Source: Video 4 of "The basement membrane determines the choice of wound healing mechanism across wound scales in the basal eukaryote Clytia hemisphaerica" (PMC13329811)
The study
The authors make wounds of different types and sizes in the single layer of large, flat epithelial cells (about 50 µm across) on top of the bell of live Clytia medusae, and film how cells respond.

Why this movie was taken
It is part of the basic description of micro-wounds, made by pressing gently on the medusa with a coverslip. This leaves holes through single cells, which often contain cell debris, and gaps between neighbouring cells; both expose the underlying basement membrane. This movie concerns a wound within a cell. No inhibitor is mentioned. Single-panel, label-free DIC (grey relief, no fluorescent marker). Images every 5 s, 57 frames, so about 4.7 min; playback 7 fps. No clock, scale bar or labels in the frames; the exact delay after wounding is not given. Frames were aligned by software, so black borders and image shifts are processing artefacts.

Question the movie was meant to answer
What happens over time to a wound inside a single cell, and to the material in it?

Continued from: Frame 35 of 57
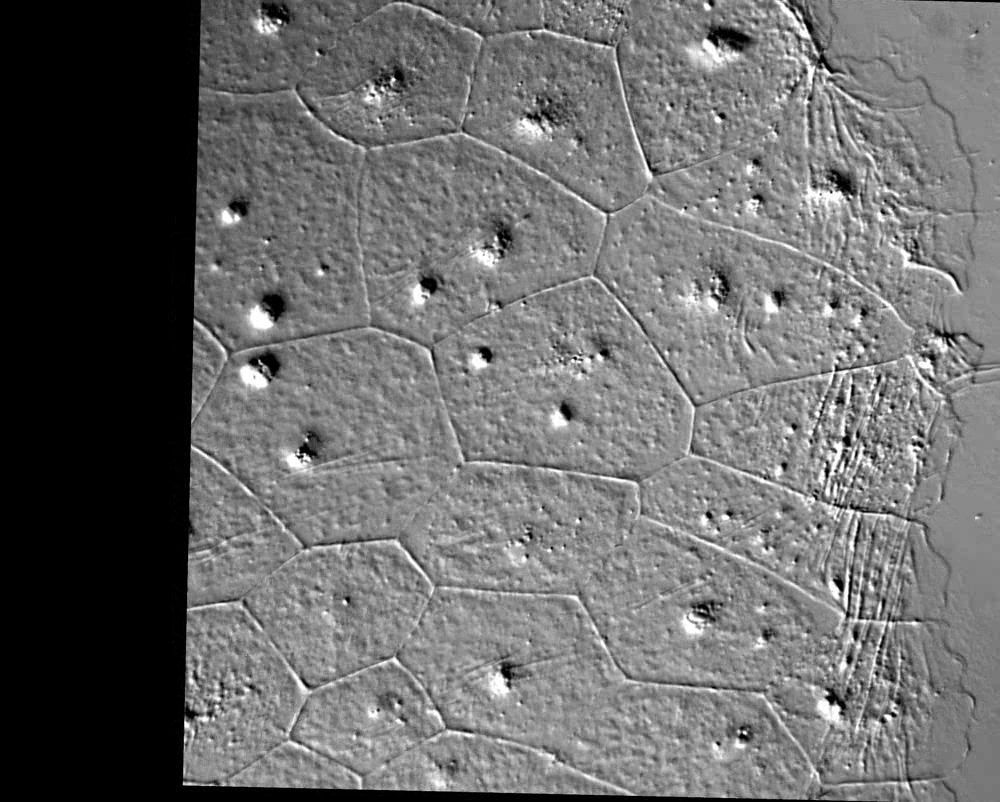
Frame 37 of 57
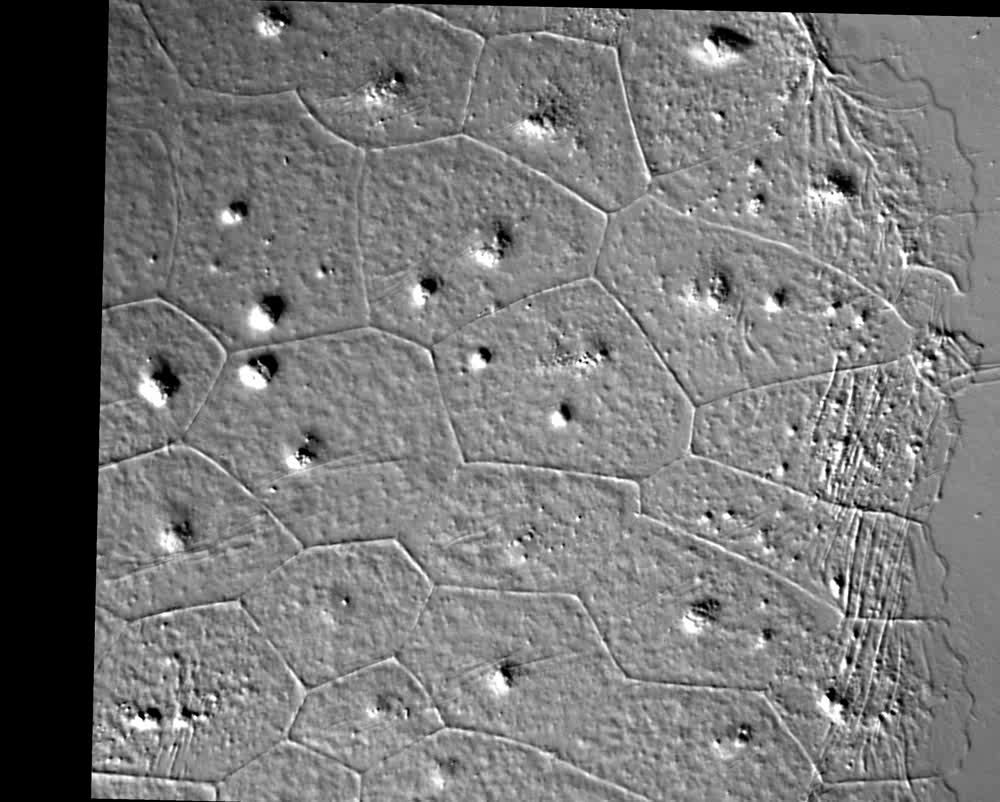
The punctured cell is probably shedding the debris from its healed site. Over these 10 s the tight group of beads slides another 1.5 µm or so toward the large bare area, almost reaching a round inclusion, while that inclusion, the cell's borders and finer granules at the repair site hardly move. Stretch of the lamella should carry the inclusion along too, so the beads are more likely loose on the cell surface, although transport within the cell could still look like this. The seal holds behind them.

The interior strain is not building steadily: several folds noted earlier soften or shorten, which fits intermittent tension better than a wave spreading from the wound. A cell far from the bare area also carries short folds beside a row of granules, but it has only just come into view, so their age is unknown.

Cells at the bare area stay tightly folded. At one junction the thick, granular edge draws back a little further while the thin fringe barely moves, so contraction is still not closing the large gap.

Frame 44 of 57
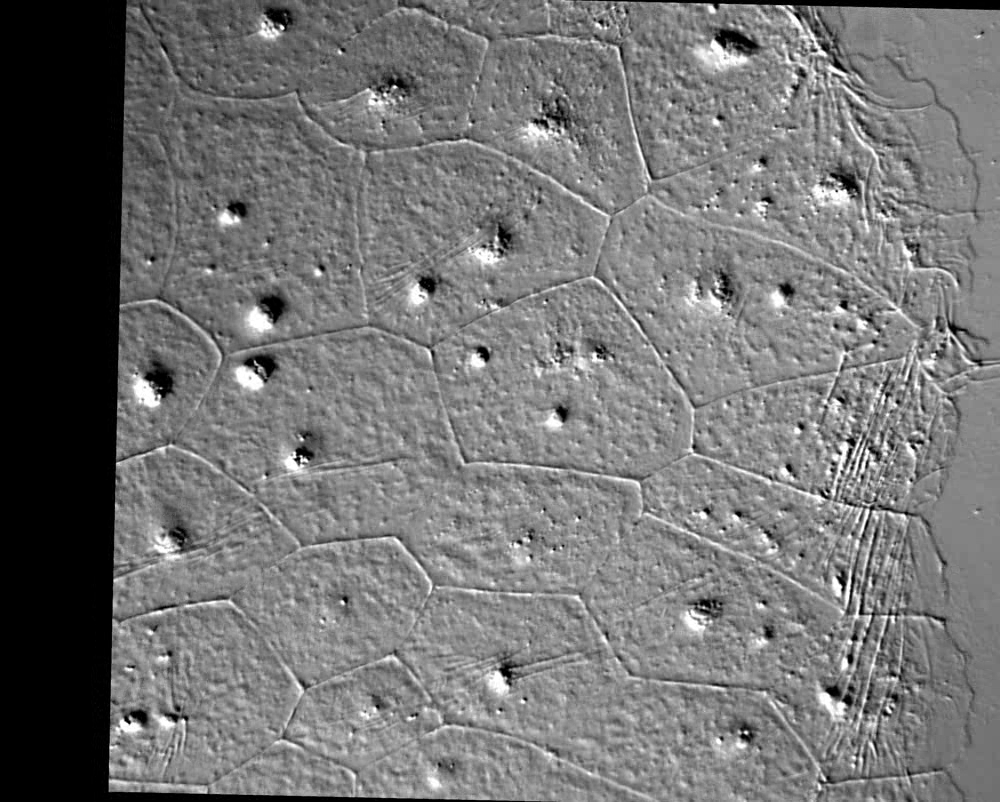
Tension in the cells facing the large bare area is now converging on a junction. Folds that ran side by side along the margin tilt and gather like a fan toward the puckered cell corner at the wound edge, which suggests that contractile bundles, probably actomyosin, are pulling on a shared anchor. At the next cell junction along the margin, the thin fringe draws into a notch and its scallops partly smooth out. Its grip on the basement membrane is therefore less uniform than I inferred earlier, and the gap is still not closing.

Interior folds lengthen and multiply, again mostly pointing toward the margin, notably beside the inclusions of several uninjured cells, whose borders barely move. The far cell with the granule row quickly becomes smoother, leaving two clumps and a few short folds, probably by flattening.

The punctured cell stays sealed while the clump of beads moves across its round inclusion and begins to emerge on the far side, some 7 µm from where it started. The inclusion is not displaced as the beads pass, so the clump most likely lies above the cell rather than in its cytoplasm. Fainter granules and a few short creases stay at the repair site; these may be the cell's own, or debris left behind.

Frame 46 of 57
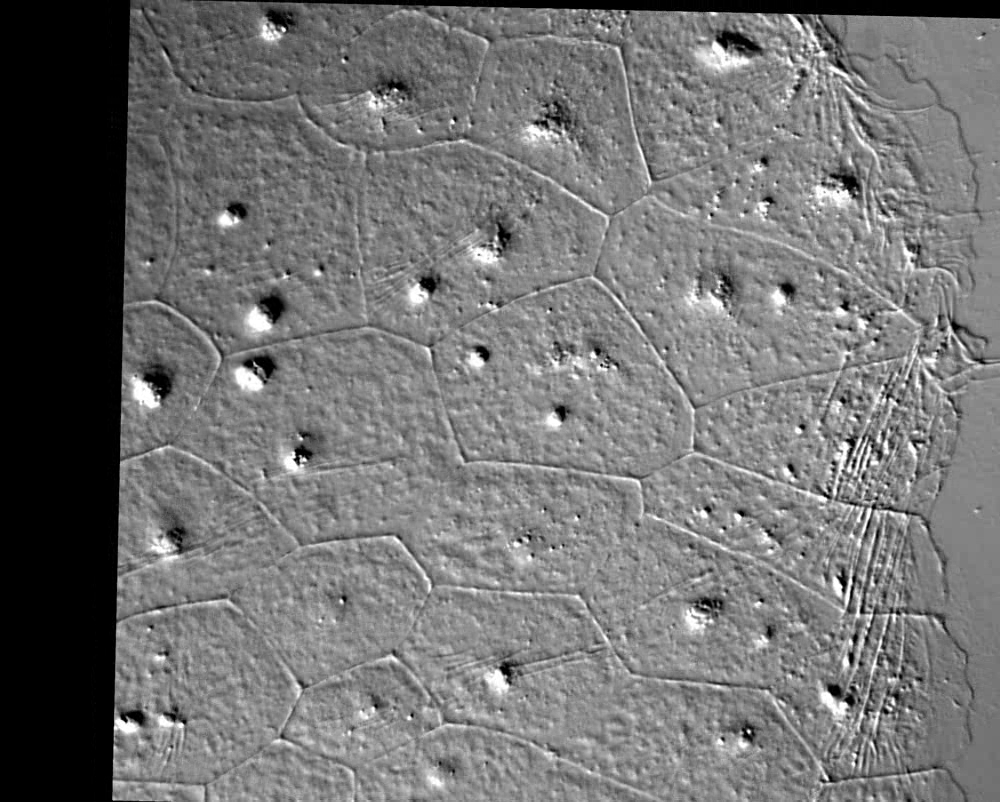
The interior cells are exchanging strain rather than accumulating it. Over these 10 s, folds soften in a cell far from the bare area, and a paired crease beneath a neighbour's inclusion thins toward a single line. Meanwhile, short folds become clearer beside the granules of other uninjured cells. Borders barely move, so each thin lamella probably buckles and flattens under small, local changes in tension. This asynchrony fits intermittent contraction better than one pull spreading from the wound, although uneven transmission through junctions could look similar.

The cells facing the bare area stay tightly folded, with creases still converging on the puckered junction, so the pull there is sustained. Their thin fringe changes shape only slightly, without clear net closure.

The punctured cell remains sealed, and the faint creases at its repair site nearly disappear, so the brief creasing was not the start of renewed contraction. The bead clump has now separated clearly from the granules left at that site: it moves another micrometre or so, past the round inclusion toward the large bare area. The granules left behind stay in place, which supports release of a loose clump of debris rather than flow of the whole cytoplasm.

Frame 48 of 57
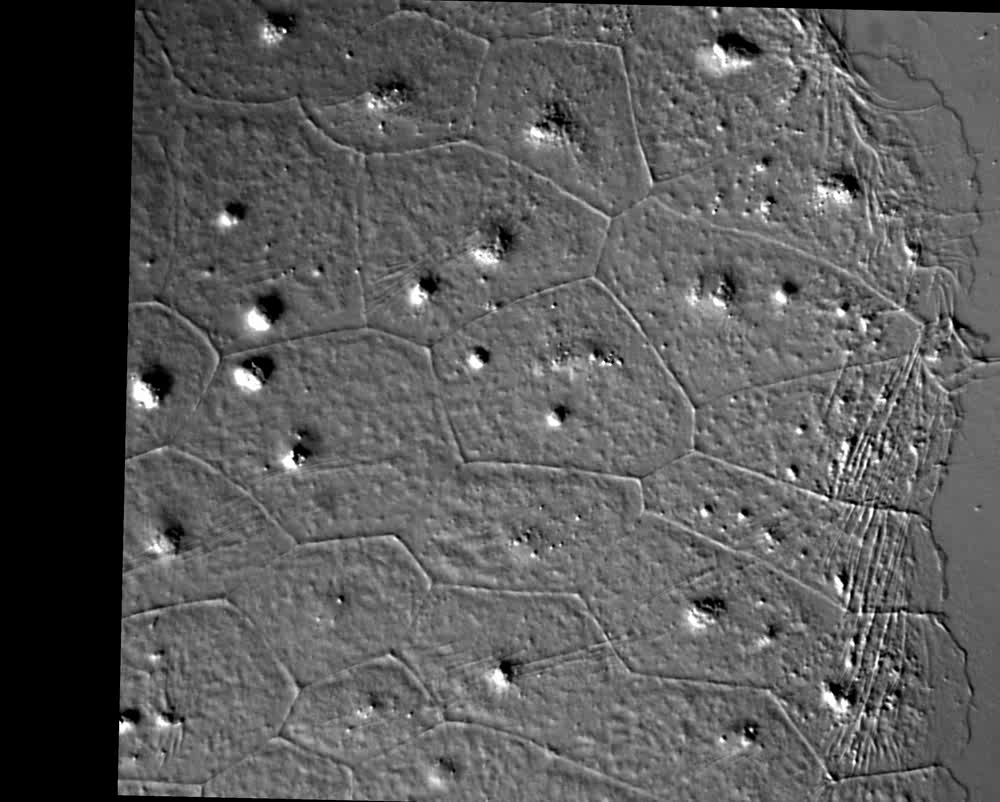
Strain keeps shifting between the interior cells, and at least some of it passes between neighbours. Over these 10 s, the crease beneath one cell's inclusion fades further and folds soften beside another cell's granules, while a faint new line forms along a row of small granules in a nearby cell. Creases running from one cell's inclusion to its border now appear to continue faintly into the adjoining cell. That suggests tension is transmitted through the junction, so local contraction and mechanical coupling probably act together, whereas I had leaned toward separate contractions. A drop in illumination at the end makes the weakest fading less certain.

The cells facing the bare area hold their tight folds and puckered junction, and their thin fringe makes no clear advance, so sustained pull still does not close this gap.

The punctured cell stays sealed, and the granules at its repair site and its borders barely change. The bead clump keeps moving away from that site, by about another micrometre, and is now about 10 µm from where it began. The repair therefore stays mechanically stable while material from it slides off across the cell.

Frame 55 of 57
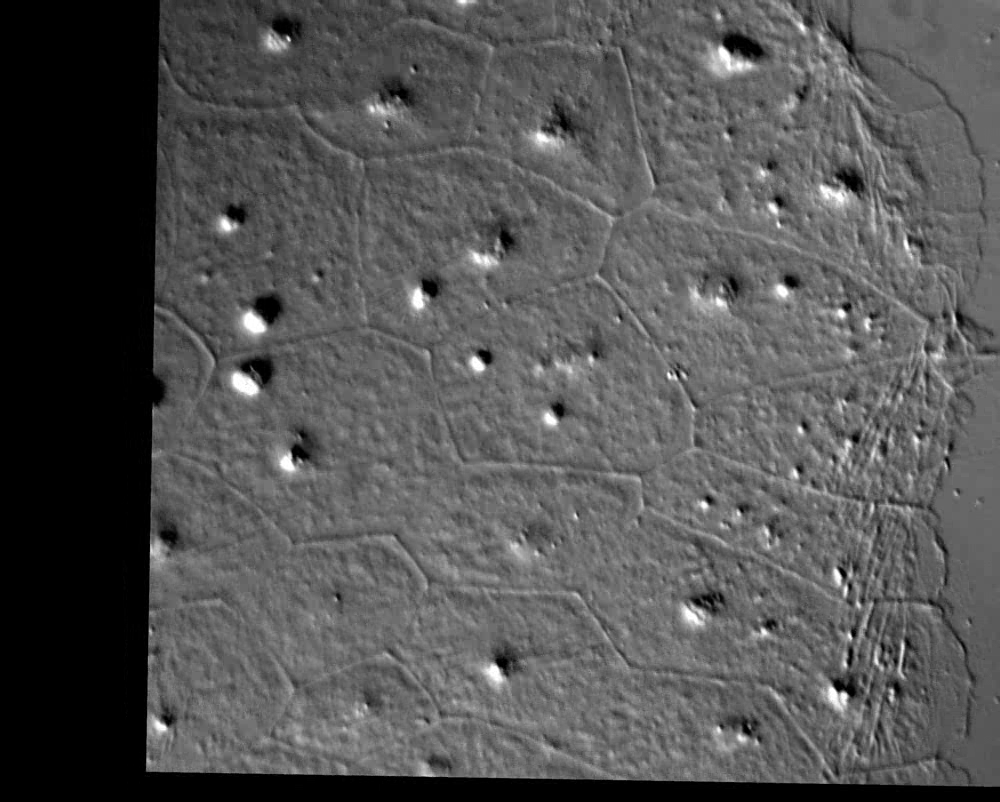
The punctured cell's debris now leaves it altogether. The bead clump glides on from the repair site, slowly at first, then at about 0.8 µm/s in the last 10 s, and crosses the border onto the neighbour facing the bare area without bending it. An object that passes over an inclusion and then a cell junction must lie above the sheet, so the clump is extruded material, most simply the wound's own debris. When the epithelium's fine texture blurs at the end, the beads stay crisp, as expected for an object in a different plane. Its quickening pace suggests that it has lost its last attachment and is drifting with the water. The repaired cell stays sealed, with finer granules still in place.

Interior creases strengthen for about 20 s: those beside one cell's inclusion cross the border and line up with a re-sharpened crease beneath its neighbour's inclusion. This favours pull passed through cell contacts, although the whole sheet also came into sharper focus then. The folds weaken a little, and almost all vanish in the final 5 s step as texture softens everywhere, so their loss is probably a focus change rather than relaxation.

The cells facing the bare area keep their folds gathered at the puckered junction. Their fringe loses a notch near the corner, but the gap stays open.

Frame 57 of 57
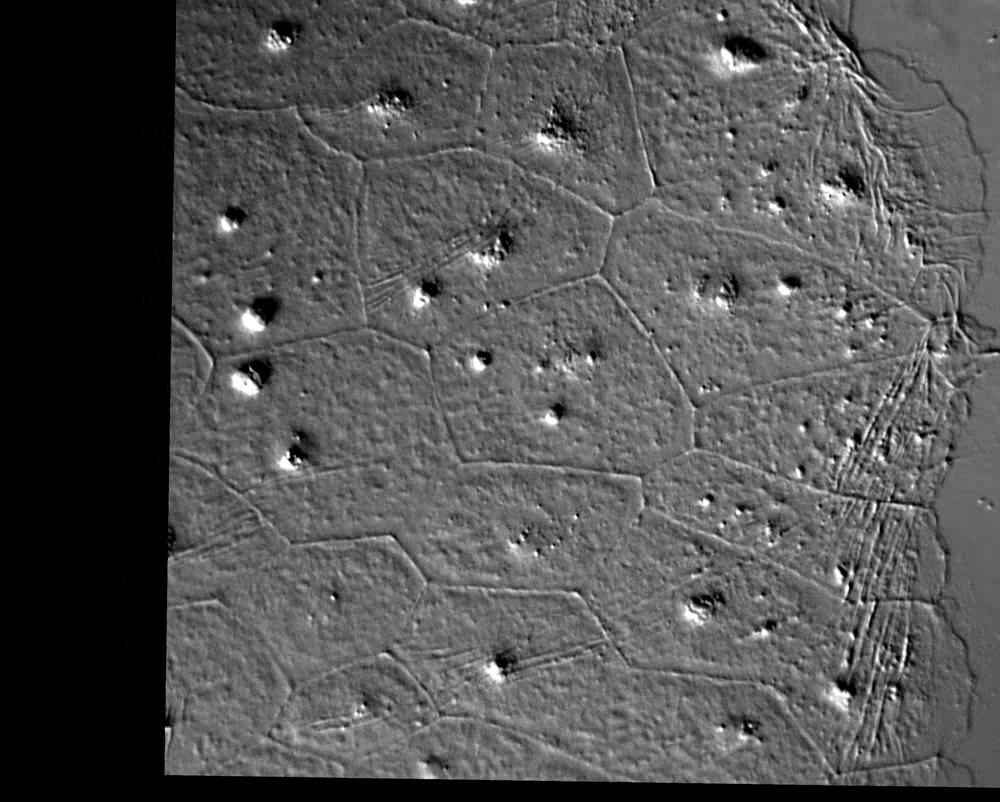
The interior cells were still under strain: as focus returns over these 10 s, crisp folds reappear beside their inclusions along with the fine granules, some lining up across shared borders. This supports the earlier reading that their sudden loss was a focus change, not relaxation, so their return is not a new contraction either. The aligned creases still fit pull transmitted through junctions.

The punctured cell ends the movie sealed, almost free of folds and rid of at least part of its debris. The bead clump has moved about another 7 µm and now lies over the neighbour, clear of the shared border and about 30 µm from the repair site. It closed its hole within about 45 s, relaxed over the next minute or two, and then shed this material without visibly reopening, so sealing came well before clearance. Finer granules remain at the site; whether they are the cell's own or debris that was covered or taken up cannot be told.

Cells facing the large bare area remain tightly folded toward the puckered junction, yet their fringe has not closed that gap, unlike the rapidly repaired hole.

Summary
The exumbrella epithelium is a thin sheet that restores its seal at several scales. The punctured cell closed a roughly circular hole, about 15 µm wide if the cell is typical, from all sides: the diameter fell about 30% in 10 s, more slowly by 20 s, and no opening was visible by 45 s. Its borders stayed largely in place while nearby cytoplasm and debris gathered into a granular knot with radial folds. The folds faded between about 65 and 150 s. A compact clump of beads then left the closure point (from about 145 s), slid over the cell's inclusion, crossed the cell border at about 265–270 s and ended over a neighbour, about 30 µm away. The site never visibly reopened through 280 s.

In larger Clytia wounds, lamellipodia meet, the tissue contracts and puckers, then it relaxes (PMC5735930). This hole follows a similar course, although DIC cannot separate lamellipodial pull from contraction of the rim.

Neighbours zipped most small border gaps within 45 s and the elongated gaps near the large bare area by about 90–115 s. Cells facing that area became strongly folded from about 90 s, and by 215 s their folds converged on a puckered junction. Their thin fringe changed shape locally but did not close the bare area.

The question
A wound inside one cell closes within about 45 s of filming, without loss of the cell (frames 1–10). The cell then relaxes and stays sealed (frames 14–57). Time since wounding is unknown, and DIC cannot prove membrane fusion.

The material is at least partly extruded. The closing rim crowds the debris (frames 3–7) and bunches it in a knot (frames 10–24). As the knot flattens, a bead clump emerges (frames 24–31) and moves off as a unit (frames 31–57). It passes over an inclusion and a cell border without displacing them, and stays sharp when the sheet goes out of focus, so it lies above the epithelium. Contraction probably squeezed it out, and water movement probably carried it away; neither force is seen directly. Single grains cannot be followed through the knot, and the granules left at the site may be the cell's own or retained debris.

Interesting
1. Debris left the surface only after the hole had sealed and the folds had relaxed, and then sped up from about 0.1–0.2 to 0.8 µm/s. Closing beneath the debris may lift it, with a last tether breaking later. Confidence in extrusion is high; the tether is a guess. Label membrane and cytoplasm, image in depth, and test whether myosin inhibition leaves debris inside.

2. Cells facing the bare area fold in register across shared borders while their thicker edge draws back by roughly 5–10 µm behind a thin fringe. They may form a multicellular contractile band that competes with, or prepares for, lamellipodial closure. The alignment is clear; contraction is probable, and passive compression is possible. Image live actin and myosin, and cut the folds with a laser.

3. Interior cells form transient creases, some aligned across junctions with little border movement. They may pass tension through their contacts; wounding is known to raise edge actin in Clytia cells 3–4 cells from a margin (PMC10620158). Confidence is moderate, because separate contractions could coincide and focus changes hide folds. Use focus-stabilised imaging, and cut a crease to see whether its partner relaxes.

